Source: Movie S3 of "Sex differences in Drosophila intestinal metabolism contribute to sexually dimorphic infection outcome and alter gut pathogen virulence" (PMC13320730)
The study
The authors feed adult Drosophila melanogaster of both sexes the gut pathogen Pseudomonas entomophila mixed with sucrose, or sucrose alone as the control, and compare survival, bacterial load, defecation, gut movement and gut metabolism between the sexes.

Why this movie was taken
It is one of four example recordings (female or male, sucrose or P. entomophila) from an ex vivo assay in which movements of the dissected gut are counted. This one is the uninfected control: the gut of a male w1118 iso fly, 1 h after sucrose feeding, kept in Schneider's medium. Single panel, greyscale; no fluorescent marker is mentioned, and the image looks like transmitted light. The text does not say which gut regions are in view or which end is which. 61 frames, about 1 s apart, covering 1 min (printed clock 0 to 59.99 s), played back in 30 s at 2 frames per second. Scale bar 100 µm.

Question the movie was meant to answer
Does the isolated gut of a sucrose-fed male move during one minute, and if so where, how often and in what way?

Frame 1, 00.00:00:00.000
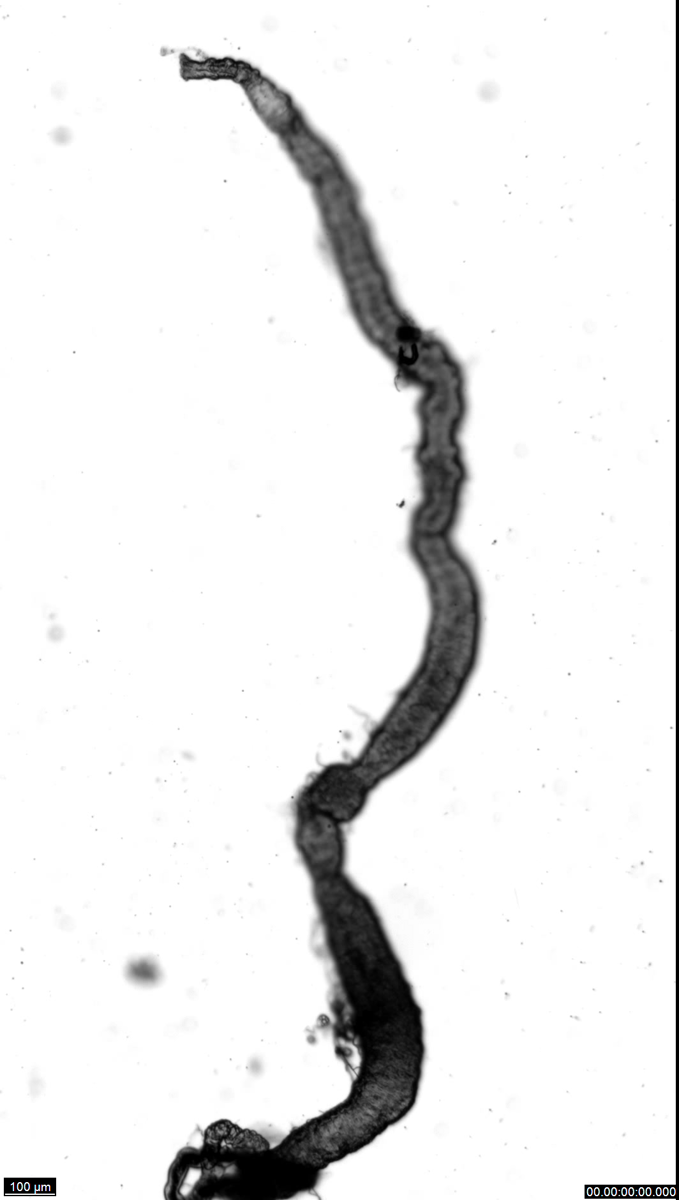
This is a male fly's gut, cut out of the body but still living in Schneider's medium: an epithelial tube that digests and absorbs, sheathed in visceral muscle. In the fly midgut, inner circular fibres narrow the lumen and outer longitudinal fibres shorten and bend the tube; together they mix and push the contents. The muscle can contract on its own, and nerves and peptides from enteroendocrine cells tune it. Dissection cuts off the brain and the circulating hormones, so the assay asks what activity the gut itself sustains. Sucrose feeding without bacteria makes this the male baseline against which infection-induced movement can be judged.

One frame cannot show motion, but the gut is intact along most of its length and unevenly shaped. Long stretches are smooth and open, whereas the segment just beyond the dark clump stuck to the wall has a scalloped outline, suggesting partly contracted or slack muscle. Farther along, a narrow waist separates a rounded swelling from a wider, more opaque segment; this could be a fixed regional boundary or a held contraction. The opacity probably reflects thicker tissue or more luminal content. Without a marker I would not assign head and tail ends. Constrictions that change will reveal active muscle; those that stay are probably anatomy.

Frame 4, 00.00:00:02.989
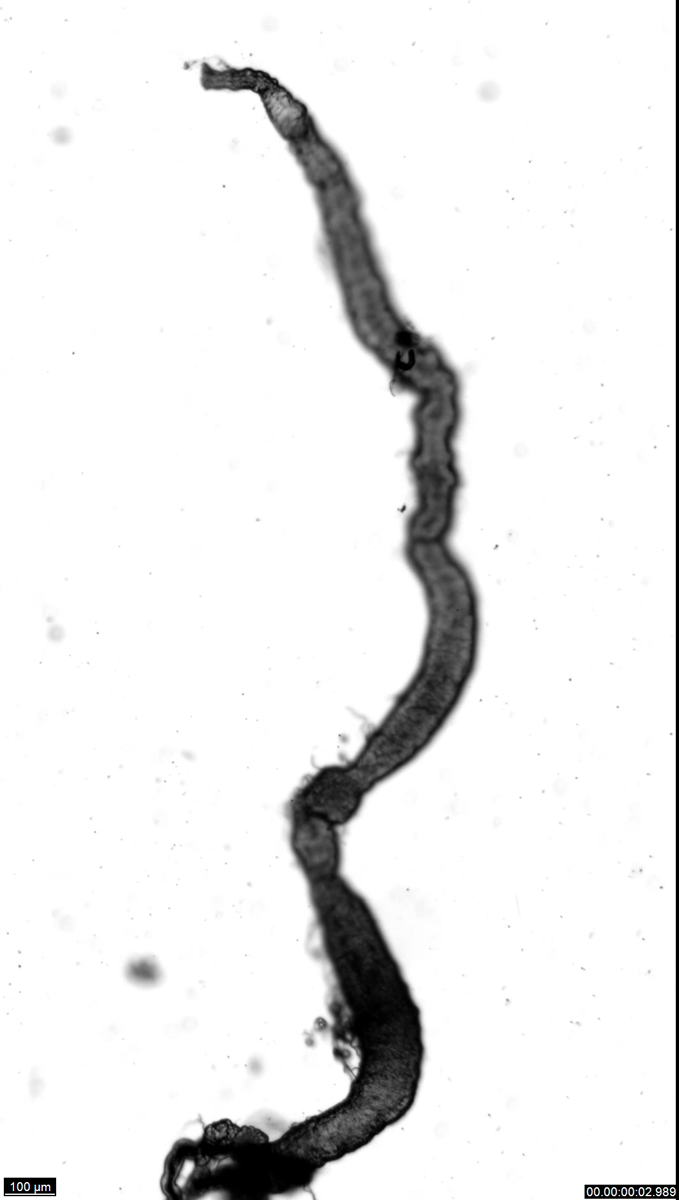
The gut is already moving without brain or bacteria: within three seconds its narrow free end draws back toward the rest of the tube. The stretch between the pale bulb near the tip and the dark clump shortens by roughly 4%, and the bulb becomes shorter and rounder, with a sharper notch at its junction with the tube. Most of the bulb's sideways swing, about 30 µm, comes between 1 and 2 s, so it is not a steady drift. Specks in the medium stay put, ruling out stage movement. Longitudinal muscle probably drives the shortening, though a change of focus could contribute.

At the opposite end, a small lobe beside the opaque segment, covered by a branching, probably tracheal network, rises and flattens by 5–15 µm from one second to the next. A second and faster site is therefore active there. Whether the lobe is crop, hindgut or something else cannot be told.

The scalloped segment and its neighbours shift by 5–20 µm but keep their outline, so they are probably being tugged passively. The broad part of the opaque segment barely moves. The waist and rounded swelling hold their shape, which fits fixed anatomy, but three seconds cannot exclude sustained contraction.

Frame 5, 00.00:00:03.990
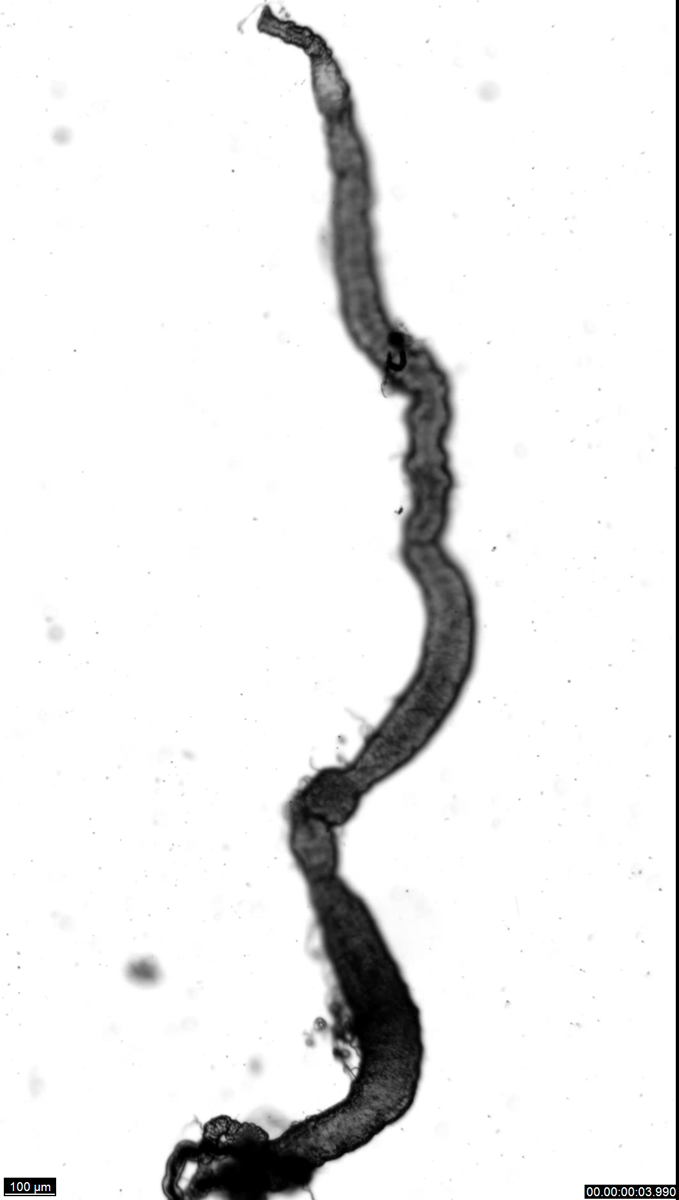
The narrow end swings and re-extends, so the earlier shortening was the contracted phase of a reversible movement. In one second the tip travels roughly 150 µm, the limb between it and the dark clump straightens, and its length recovers by a few percent. The pale bulb lengthens and slims again, which fits longitudinal fibres relaxing after their pull. The sideways swing probably needs uneven tension around the tube, with fibres on the side it turns toward pulling harder than those opposite. Elastic recoil could contribute.

The clump shifts slightly the opposite way, so this limb pivots just above it. Small specks near the limb also shift, but far less than the tip, so the gut is more likely stirring the medium than being carried by it.

The scalloped segment is displaced with its contour intact, again looking towed. Beyond it the tube, waist, swelling and opaque segment stay almost still, while the lobe at the far end rounds up once more. Activity is therefore concentrated at the two ends, with no constriction travelling along the tube between them.

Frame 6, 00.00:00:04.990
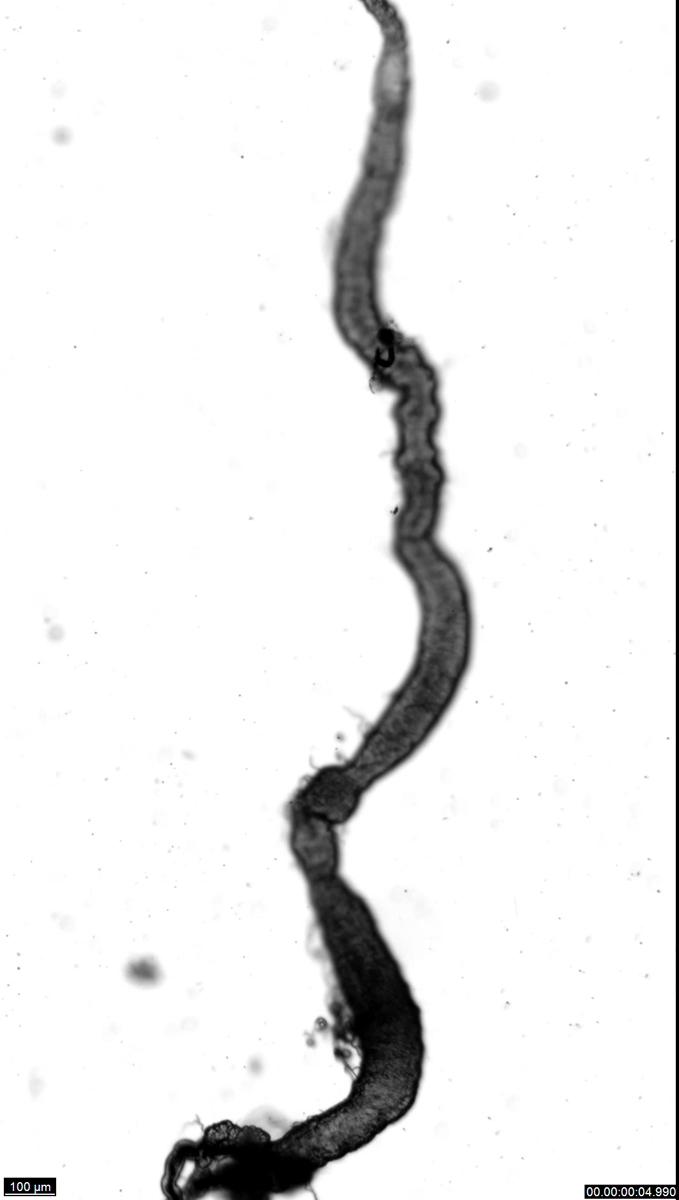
The narrow limb swings again, now by bending rather than shortening. Within one second the pale bulb moves sideways by about 130 µm, and the previously gently curved limb bows between bulb and clump, with the inside of the curve facing the direction of travel. The bulb-to-clump length stays about the same or grows slightly, and the bulb lengthens further. Longitudinal fibres on the inside of the bend are therefore probably pulling while the opposite side gives way; elastic recoil or a twist of the tube could contribute. The tip has swung out of view, so its own contraction can no longer be judged.

The opaque segment shows activity of its own. Its tapered part, about 140 µm beyond the waist, narrows by roughly 6–7 µm, with both walls drawn inward. This fits a weak local ring of circular muscle; with one frame, a slight twist remains possible.

The clump and scalloped segment shift about 20 µm opposite to the limb. The next tube moves roughly half as far, and the waist hardly at all. This fading displacement with intact scallops strengthens the case for passive towing. The bowed limb keeps its width, so no ring of contraction is seen travelling along it.

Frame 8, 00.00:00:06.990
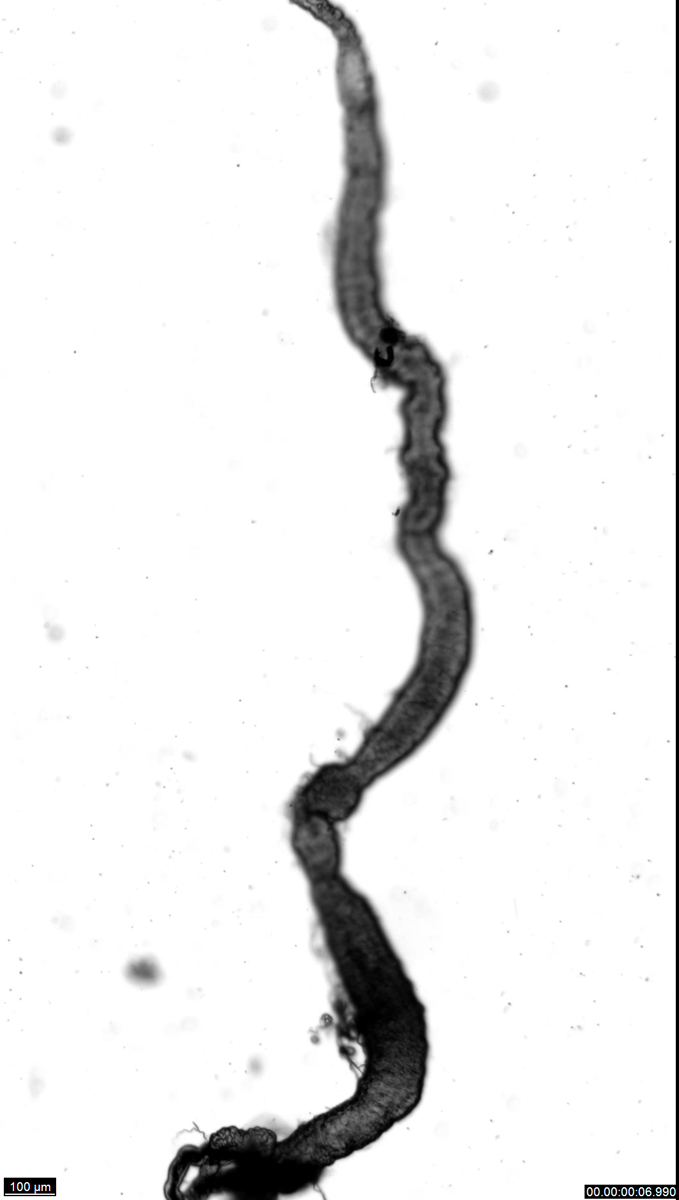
The narrow limb holds its bend for about a second, then swings back, so the bow was a reversible contraction. Bulb and clump stay almost still until near 6 s. In the following second the bulb returns by roughly 75 µm, a little over half its previous excursion, and the bow mostly straightens. If elastic recoil alone were acting, the limb should have begun returning at once; the pause suggests that longitudinal fibres kept their tension before relaxing. Shortening of the fibres on the opposite side could also drive the return. Bulb-to-clump length and limb width change little, so this is again mainly bending, with no travelling constriction. The narrow tube beyond the bulb is more exposed and curved, but its end remains out of view.

The opaque segment's shallow narrowing opens again, mostly by 6 s, so closing within a second is followed by slightly slower relaxation. Its broad part shifts almost 10 µm although the waist moves only a few, and the lobe at the far end shifts about as far in the same direction, so the push probably comes from the far end. The clump and scalloped segment move about 10 µm opposite to the limb, scallops intact, as a pivot predicts.

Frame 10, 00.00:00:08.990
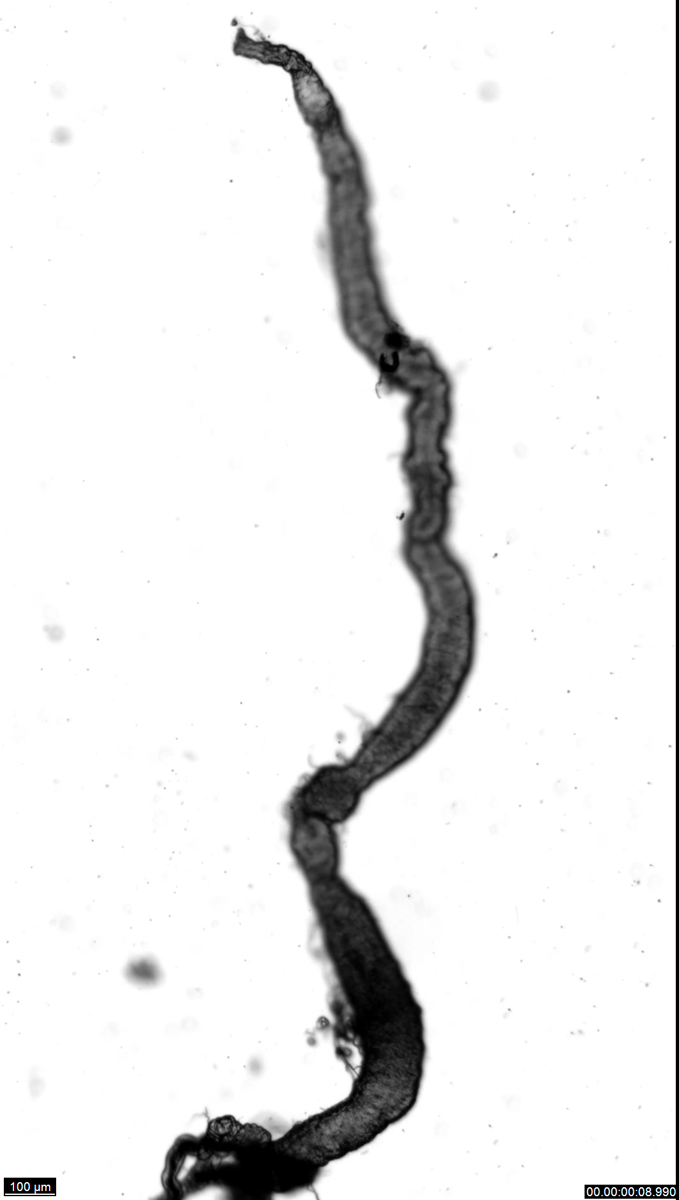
The narrow limb keeps swinging back and now also shortens slightly, so the return is probably a new longitudinal contraction as well as relaxation of the last bend. Over two seconds the bulb travels about 95 µm at a fairly even pace, first mostly sideways and then more toward the clump. The bulb becomes shorter and rounder, as in the first contraction, and its junction with the narrow tube kinks more sharply. The swing has now undone the earlier excursion, slightly overshooting, which favours pull from longitudinal fibres on the opposite side over elastic recoil alone. Tilt out of focus could account for part of the shortening. The cut end is back in view, and no constriction travels along the limb.

The clump and scalloped segment shift about 10–15 µm, mostly opposite to the limb's sideways travel, contour intact. The waist stays nearly still, yet the lobe at the far end of the opaque segment rises by nearly 20 µm and rounds up, while the broad opaque part beside it slides back about as far as it had just moved. The far-end tissue is therefore contracting on its own and tugging its neighbour, out of step with the limb.

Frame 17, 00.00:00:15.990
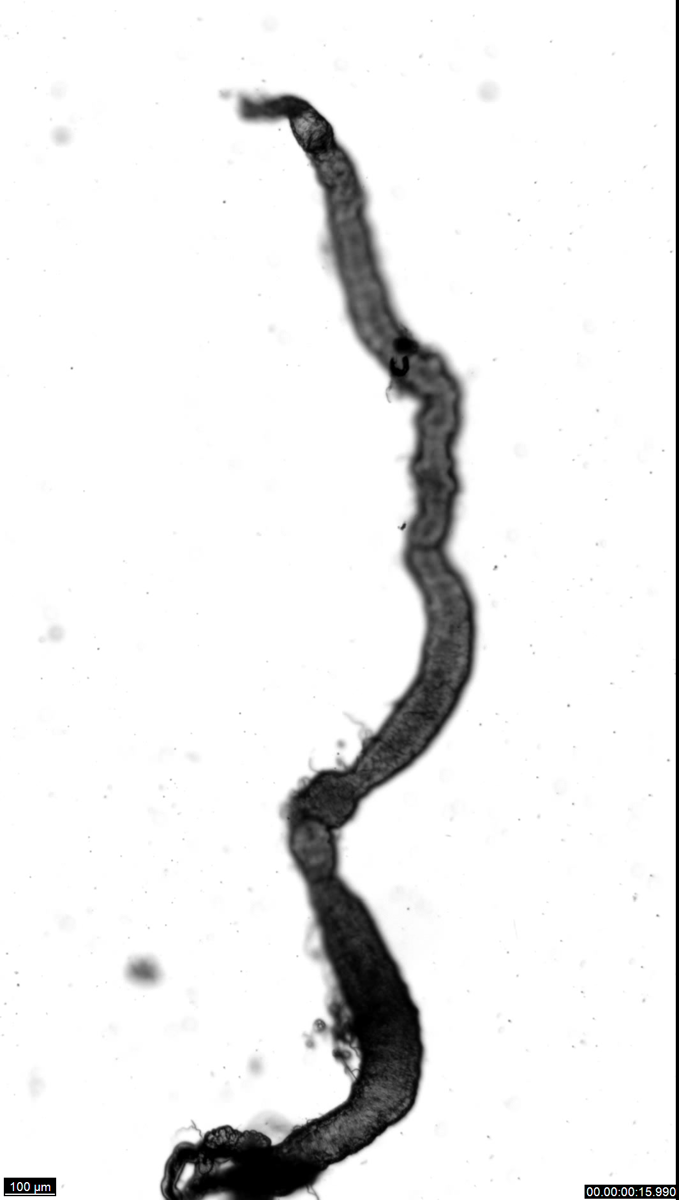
The narrow limb is contracting lengthwise more slowly than in its early swings, and then holding the shortened state. From 9 to about 14 s the bulb travels roughly 70 µm, mostly toward the clump; it then sways about 25 µm sideways and stops without lengthening. The bulb-to-clump stretch ends about 7% shorter, the bulb is small and round, and the wall beside it looks crumpled, as expected if longitudinal fibres gather a slack epithelium. The sustained hold suggests maintained muscle tension rather than a brief twitch. The cut end bends across the axis and blurs as the bulb sharpens, so tilting may exaggerate the shortening. No constriction travels along the limb.

The far-end lobe keeps rising and flattening, by as much as 16 µm between 14 and 16 s, while the limb holds; the two sites are not working in step. The tapered part of the opaque segment narrows faintly at 13 s, about 140 µm beyond the waist as at 5 s, and opens again a second later.

The clump and scalloped segment shift about 20 µm sideways and slightly away from the bulb. A pull from the shortening limb should draw them toward it, so passive towing is not sufficient; the segment may contract weakly, or be pushed. The waist remains essentially fixed, favouring anatomy over a transient constriction.

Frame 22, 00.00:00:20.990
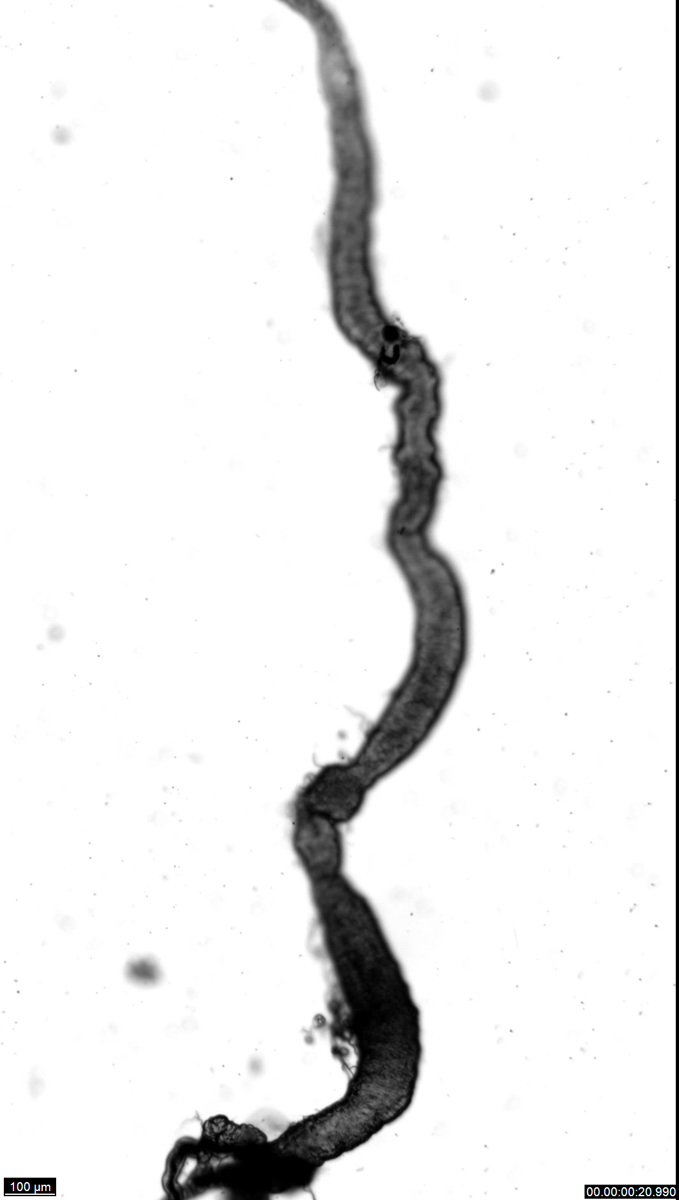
The narrow limb ends its sustained contraction with a rapid relaxation. It stays shortened until about 19 s, while the bulb creeps roughly 60 µm sideways, suggesting that tension continues unevenly around the wall. Within the next second the bulb-to-clump stretch lengthens by about 10%, the crumpled wall smooths, and the bulb becomes slim and pale again. This fits longitudinal fibres letting go and the stretched wall recoiling, though loss of tilt may exaggerate the lengthening. By 21 s length changes little, but the limb swings back the other way by over 80 µm, probably a fresh one-sided pull. The cut end leaves view.

Just before that release, at 19 s, the tapered part of the opaque segment pinches clearly: it loses up to about 13 µm, some 10% of its width, with both walls drawn inward, and is almost smooth again a second later. It is the same place that narrowed weakly at 5 and 13 s. A local ring of circular muscle contracting briefly fits this best.

The clump and scalloped segment shift about 30 µm, mostly in the last second, opposite to the swing but also toward the bulb. An extending limb should not draw them that way, so activity in the neighbouring tube remains possible. Scallops and waist persist, with no travelling constriction.

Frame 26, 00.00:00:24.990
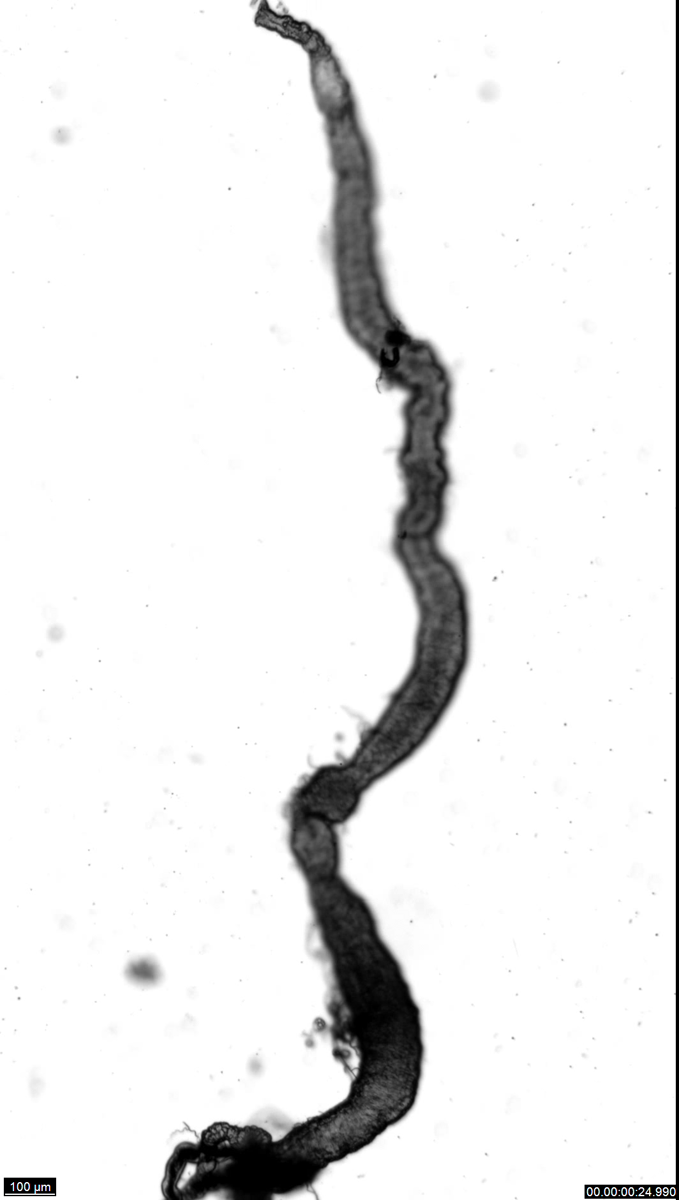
The tapered part of the opaque segment pinches again, six seconds after the last clear pinch and at the same place, so it is a second repeatedly active part of this gut besides the free limb and the far-end lobe. At 25 s its wall is rippled around a shallow notch about 140 µm beyond the waist, where the tube loses about 11 µm of its roughly 120 µm width; it was smooth from 21 to 24 s. Both walls move inward, one more than the other, which favours a local ring of circular muscle over a simple twist. At one frame a second I cannot say whether the ring travels a short way or pushes contents.

The narrow limb nearly pauses after its last swing, then turns back. The bulb stays within about 10 µm per second until 24 s, then moves roughly 25–30 µm in a second, bringing the cut end back into view. Bulb-to-clump length changes only slightly, so this is mainly bending again. The clump first drifts about 15 µm one way, then from 23 s returns and overshoots opposite to the bulb, as expected of a pivot. Scallops and waist persist.

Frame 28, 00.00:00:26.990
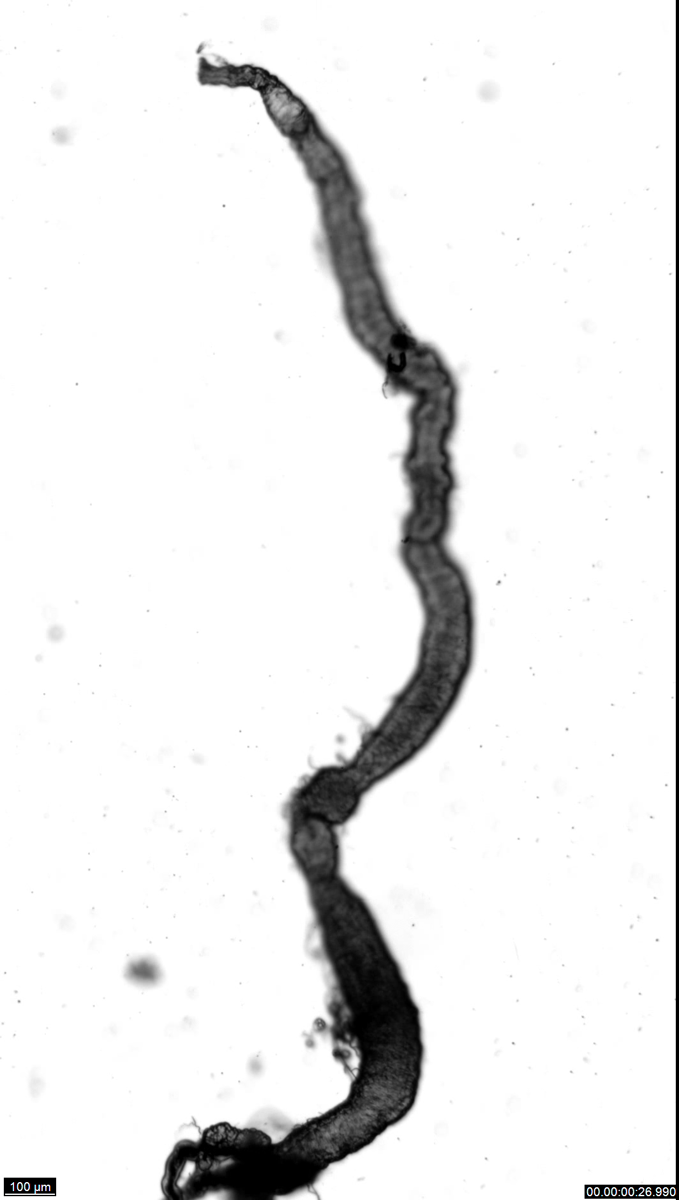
The narrow limb speeds up its one-sided bend, and the opaque segment lets go of its brief ripple. The bulb travels about 30 µm in the first second and about 65 µm in the next, curving the upper limb toward the side it swings to, so tension is probably building in longitudinal fibres on the inside of the curve. The bulb-to-clump distance falls only about 2%, while the bulb becomes slightly shorter and rounder and the cut end turns sharply across the axis. Bending therefore dominates, perhaps with some shortening near the tip. The clump shifts about 10 µm the opposite way, and the tube beyond the scalloped segment follows it, as expected of passive towing.

The opaque segment's rippled wall is largely smooth again by 26 s and stays so at 27 s. This fits a brief local contraction that relaxed, though a momentary twist remains possible. No notch appears farther along, so nothing indicates a travelling wave. The waist and swelling stay unchanged.

